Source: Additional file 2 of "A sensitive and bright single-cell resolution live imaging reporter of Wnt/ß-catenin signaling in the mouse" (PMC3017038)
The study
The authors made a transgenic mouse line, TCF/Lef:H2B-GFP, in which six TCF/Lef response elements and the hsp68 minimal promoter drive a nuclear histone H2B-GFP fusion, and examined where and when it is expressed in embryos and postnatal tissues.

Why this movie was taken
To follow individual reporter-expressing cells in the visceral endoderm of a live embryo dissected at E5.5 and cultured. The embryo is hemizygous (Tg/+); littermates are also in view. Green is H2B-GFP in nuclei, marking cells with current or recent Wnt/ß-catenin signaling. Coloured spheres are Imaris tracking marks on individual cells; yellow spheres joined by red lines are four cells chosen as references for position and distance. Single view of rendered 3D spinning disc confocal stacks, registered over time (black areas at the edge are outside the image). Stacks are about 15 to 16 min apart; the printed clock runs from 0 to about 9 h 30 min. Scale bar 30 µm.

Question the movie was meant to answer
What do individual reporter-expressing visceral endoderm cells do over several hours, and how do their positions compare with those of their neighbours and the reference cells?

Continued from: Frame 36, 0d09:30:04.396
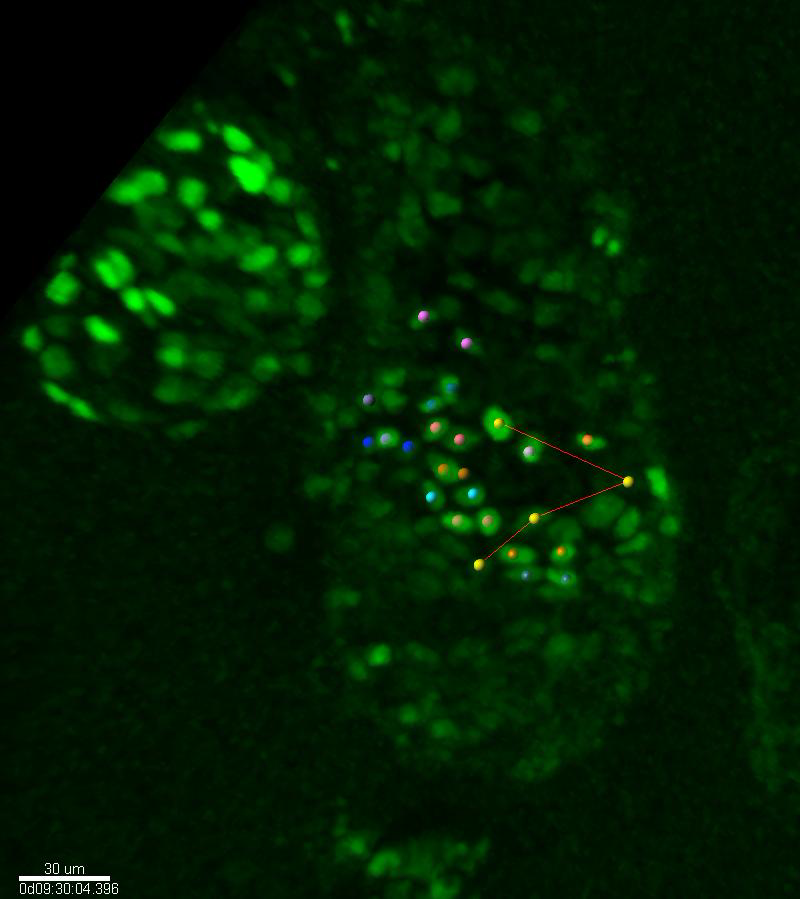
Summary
The visceral endoderm is a single-layered epithelium around the egg cylinder. Wnt-stabilised β-catenin activates TCF/Lef sites and so H2B-GFP; because the label is chromatin-bound, long-lived and inherited, it marks signaling history and traces families.

Sixteen tracked cells began as a compact patch of mostly dim nuclei, with two much brighter neighbours on the opposite flank. Until about 3 h 32 min, cells rearranged locally and often reversibly, without tracked divisions. One probable division followed by 3 h 48 min, then nine more between about 5 h 25 and 8 h 41 min, giving 26 tracked cells. One bright flank cell probably divided too, near 6 h. Daughters kept label and stayed in the patch; some sisters parted and re-approached, and families partly intermixed. Label in the patch rose about two- to fourfold in most families, much of it before 5 h 10 min.

Small reversible steps hid a net expansion: the reference links grew from about 19, 20 and 9 µm to 47, 33 and 24 µm. Calling general spreading unlikely, as I did midway, holds only for short intervals. Drift, rolling and in-plane turning contributed to much apparent movement.

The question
The movie answers it partly. Reporter-expressing cells divide, shuffle locally and spread while remaining one epithelial patch; none is seen leaving. Ten of the twelve non-reference cells apparently divide, and none of the four references does; the second and fourth references carry little label. Compare 0 h and 4 h 04 min for spacing before most divisions, 6 h 14 and 7 h 52 min for new pairs, and 9 h 30 min for the outcome. Family order along and around the cylinder is largely kept, though on average each family keeps only about two of its three nearest tracked neighbours. Rolling, depth and possible tracking errors limit distances. With no membrane marker, junction exchange is inferred. Stable H2B-GFP cannot show when signaling stops (GFP persists for about a day, and H2B fusion stabilises it further, PMC9395189), but a rising label suggests that reporter was still being made.

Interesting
1. Divisions cluster in time among neighbours: nine of ten fall within about 3 h 15 min. In other E5.5 embryos, a cell-cycle reporter also showed concerted visceral endoderm divisions, linked to anterior visceral endoderm migration (PMC6553843). I am fairly sure of the clustering in these tracks, unsure of its cause; cell selection may bias it. Unbiased tracking with a cell-cycle reporter would test it.

2. The patch widens around the cylinder from about 30 to 86 µm, but lengthens only from about 69 to 87 µm, and widening begins before most divisions. The embryo outline widens less, by roughly 40%. In other work, visceral endoderm clusters at the embryonic/extraembryonic junction shift from lying along the long axis to lying parallel to the junction (PMC1978209); whether this patch lies there is not shown. Directed rearrangement, growth or flattening in culture could contribute. I am confident of the projected change, not the mechanism; membrane-labelled 3D imaging, with and without division blocked, would separate these.

3. Two adjacent flank cells stay exceptionally bright for hours while, across the embryo, the tracked patch brightens. The pair could be sisters or share a local Wnt source; their fading after about 7 h 36 min is probably depth, since a strongly labelled nucleus stands out there again by 9 h 14 min. For the patch, the medium and a nearly unlabelled neighbour stay about as dim, and untracked nuclei in the same embryo change less, which argues against a general gain change; the patch coming nearer the objective remains possible. Confidence in a local Wnt difference is low, in continued reporter production moderate. Earlier lineage tracing, a destabilised reporter and Wnt inhibition would test both.

